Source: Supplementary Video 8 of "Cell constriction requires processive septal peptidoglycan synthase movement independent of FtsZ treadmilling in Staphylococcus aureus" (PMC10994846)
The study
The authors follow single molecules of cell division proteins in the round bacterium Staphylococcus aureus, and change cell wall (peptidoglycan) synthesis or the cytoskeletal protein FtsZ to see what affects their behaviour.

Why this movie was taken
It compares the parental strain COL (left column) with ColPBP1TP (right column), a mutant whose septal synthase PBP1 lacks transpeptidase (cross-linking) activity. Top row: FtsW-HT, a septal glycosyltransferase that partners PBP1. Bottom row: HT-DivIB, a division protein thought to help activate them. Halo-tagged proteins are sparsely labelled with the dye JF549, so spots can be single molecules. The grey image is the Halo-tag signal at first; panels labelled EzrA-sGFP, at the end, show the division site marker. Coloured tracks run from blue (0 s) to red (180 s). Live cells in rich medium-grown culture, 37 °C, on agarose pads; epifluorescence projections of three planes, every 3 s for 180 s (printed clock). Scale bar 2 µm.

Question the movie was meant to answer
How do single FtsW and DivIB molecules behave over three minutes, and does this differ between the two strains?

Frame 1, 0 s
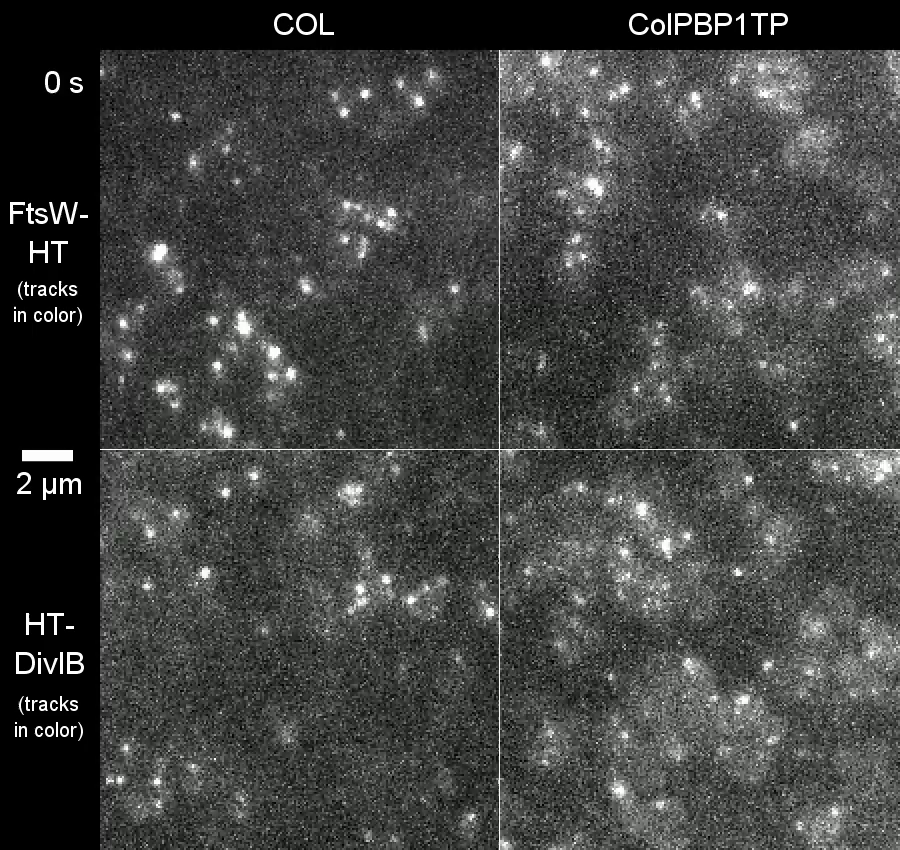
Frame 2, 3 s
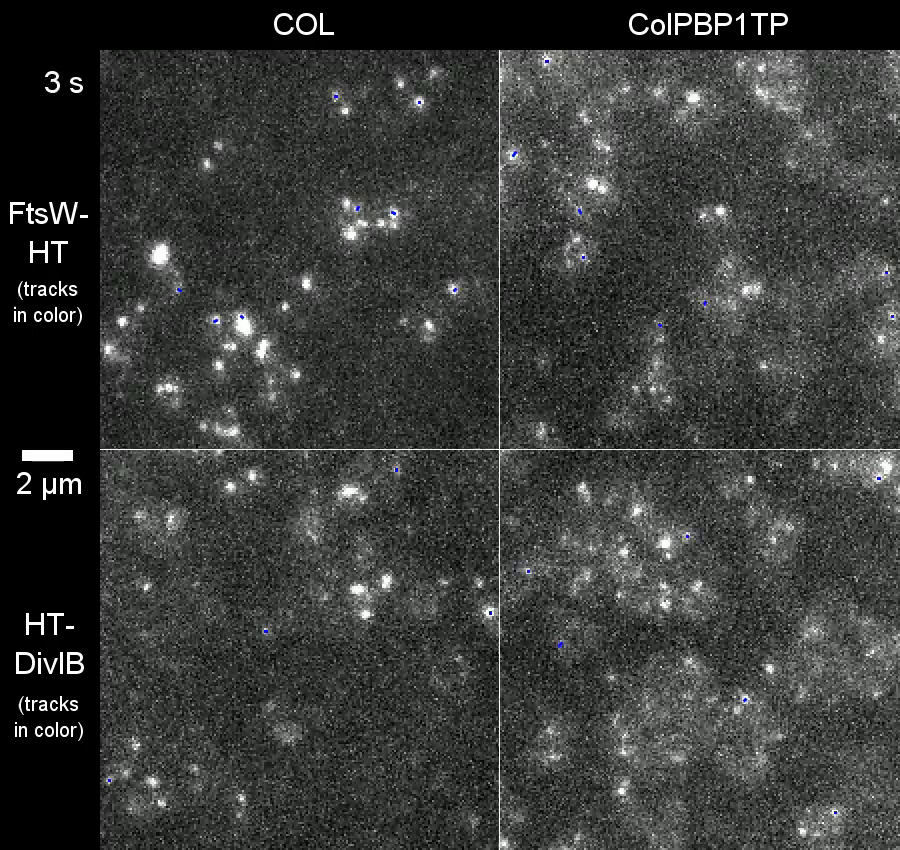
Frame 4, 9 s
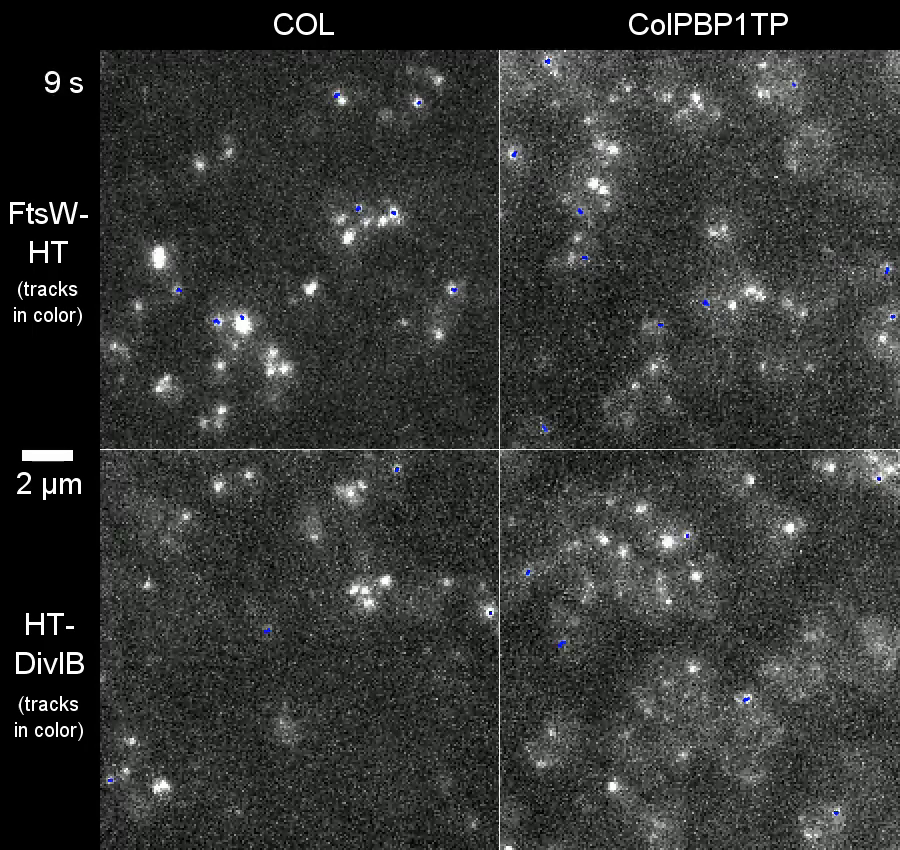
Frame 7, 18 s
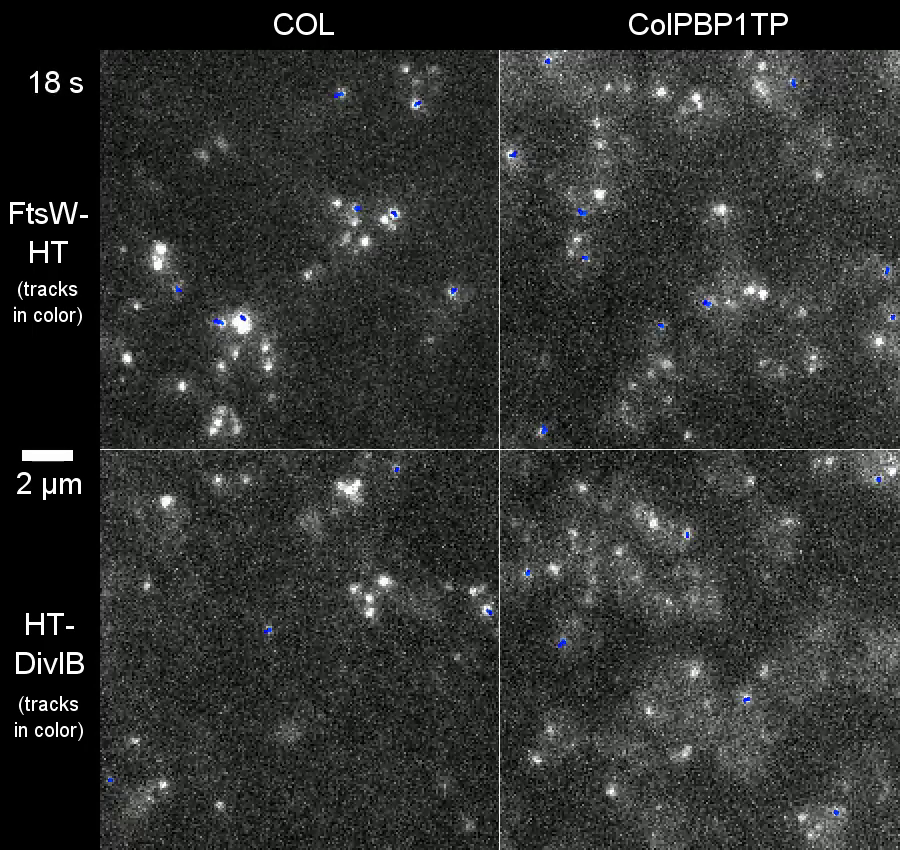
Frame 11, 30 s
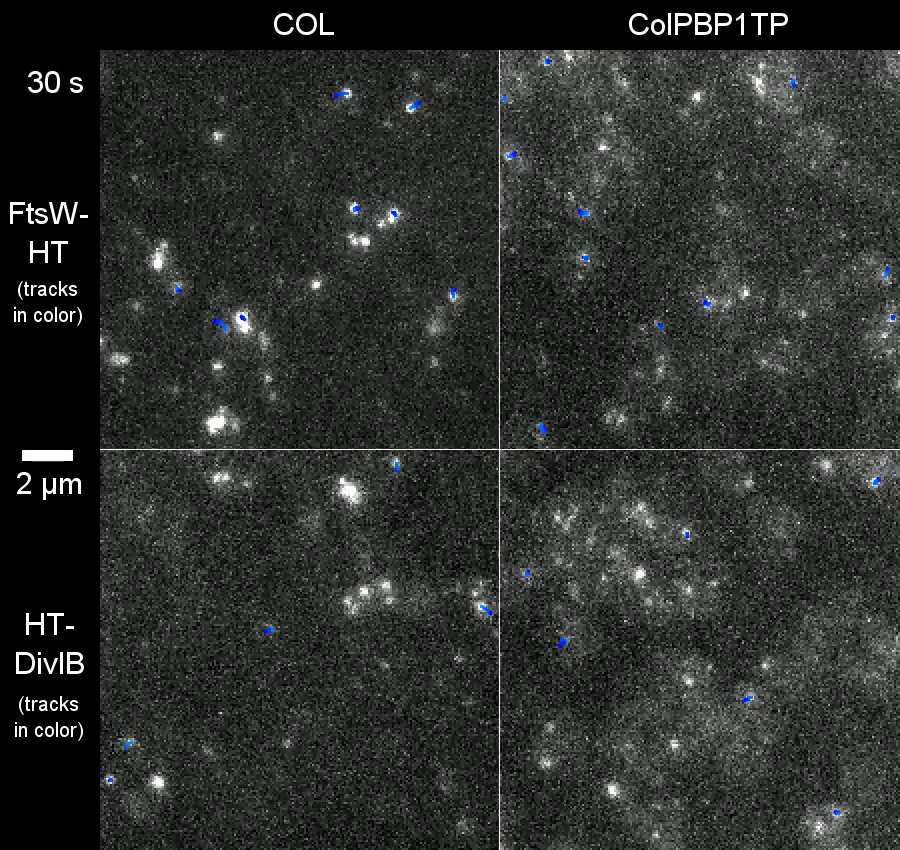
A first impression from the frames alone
One FtsW molecule makes a full septal lap and begins a second without visible release. Seen: the track starts at the top of a ring about 0.9 µm across, covers about three-quarters of it by 105 s, closes it by about 153 s, and overlaps its own start by 171-180 s, always in the same sense at roughly 20 nm/s. Known: S. aureus glycan strands are reported to be much shorter than 3 µm. Inference: the complex either starts successive strands without leaving the septum or makes very long strands that are trimmed later. The overlap is also a possible ruler for constriction: if the ring shrinks while the synthase circles, the second pass should lie inside the first. The drawn line is too thick to read that here.

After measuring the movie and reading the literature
Wall-building enzyme circles the division ring once
In one cell, a labelled cell-wall-building enzyme spot travels about 1.1 times around the division ring without a visible break, but the source paper already plots such laps and offers the long-strand explanation itself.

In this one cell the observation is real. With the coloured line masked out, grey pixels still show one continuous spot moving one way round a ring about 0.89 µm wide. It regains its starting angle at about 140 s and retraces 40-55 degrees: about 1.1 laps, 3.1-3.3 µm.

What cannot be tested comes first. Spot motion does not show where a glycan strand begins or ends, so 'successive strands' and 'one long strand' stay open. Single identity is inferred, without a bleaching-step test.

Several measurements went against the first reading. Speed is not steady: the mean is 18.8 nm/s, with a break near 129 s from about 20 to 12.5 nm/s that synthetic constant-speed spots did not show. The spot brightens about three-fold at 117-123 s, the kind of change the first reader said would count against one molecule. Brightness on the two passes over the same stretch is similar, so I keep one molecule as likelier, but a handover is not excluded. The second pass is level with or outside the first, not inside.

Other movies: closed or nearly closed loops appear in 3 of 3 single-molecule movies. Under a stricter automated test, 3 of 36 candidates besides this one show an ordered lap with self-overlap, in 2 of 3 movies and none in Video 5; the test undercounts, since it missed this track too. In Video 5, ordered loops are seen in the untreated and PC190723 panels. Two loop-like marks in the imipenem and DMPI panels were not ordered laps, and no vancomycin mark passed; numbers per panel are small. The paper's own data are the stronger evidence: vancomycin leaves near-stationary tracks (Fig. S11), and FtsZ impairment leaves speed unchanged (Fig. 5). These support synthesis-driven motion; this movie alone does not show the cause.

None of this is new. The paper says molecules can span the entire circumference, about 3 µm in 180 s, plots full and repeated laps in Figs 2 and 3, and proposes long glycan strands later cut by hydrolases. The reader's 'trimmed later' idea is the authors' own. I did not verify the 'known' short strand length in an opened paper. What remains is one slowdown with brightening in one track. Both speeds are ordinary among the paper's track sections (Fig. S12), so it carries little weight.

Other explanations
1) Handover between two labelled molecules linked as one track near 117-129 s (about 20%). For: roughly three-fold brightening over a few frames, then a speed change. Against: the rise is gradual, only transient other spots appear on the ring, brightness at revisited angles matches. Not excluded.
2) Ring tilt or focus changing brightness and apparent speed of one molecule; compatible with the best reading. Tilt about 26 deg from the axis ratio (inference). Against as the cause of the slowdown: ellipse correction leaves 17.8-27.3 nm/s early and 13.4-14.6 nm/s late; the fitted spot was not wider when dim, though masking biases width.
3) Drawing or drift artefact (<3%): ridge remains with the line masked, neighbouring track extent is fixed.
4) FtsZ treadmilling transport (<3%): treadmilling is 59.7 nm/s in COL; PC190723 stops it but FtsW still moves at 14.0 nm/s (Fig. 5).

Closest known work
Nearest: PMC10994846 (source, opened): same proteins, same full laps, same long-strand hypothesis; it does not single out this cell. PMC10994842 (opened, passages): B. subtilis PBP2B moves processively, runs often end by reversal or immobility; no full laps in the passages read. PMC9426605 (opened, passages): S. aureus PBP1-FtsW proposed to make concentric ring-like septal peptidoglycan; no single-molecule tracking in the passages read. PMC6386697 and PMC8135044: openings of search results only, not opened. Left as new: nothing beyond one unexplained slowdown with brightening.

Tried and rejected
Head position from newly coloured pixels: noisy. Free-width fits: early widths and fluxes contaminated by the bright neighbour, so no step counting. Same-angle brightness table in a check mislabelled by an unwrapping offset; redone from a check values. Automated lap test undercounts overlapping tracks; its ordering score missed this positive case. Its looser coverage filter also picked one mark each in the imipenem and DMPI panels (r 0.23 and 0.70, no revisited sectors), so not ordered laps; this corrects any claim that no loop-like marks occur there. Constriction ruler: about 50 nm expected per lap (from 21.4 nm/min), near the 39 nm pixel; no inward offset seen. EzrA appears only at the end, so ring shrinkage could not be measured.

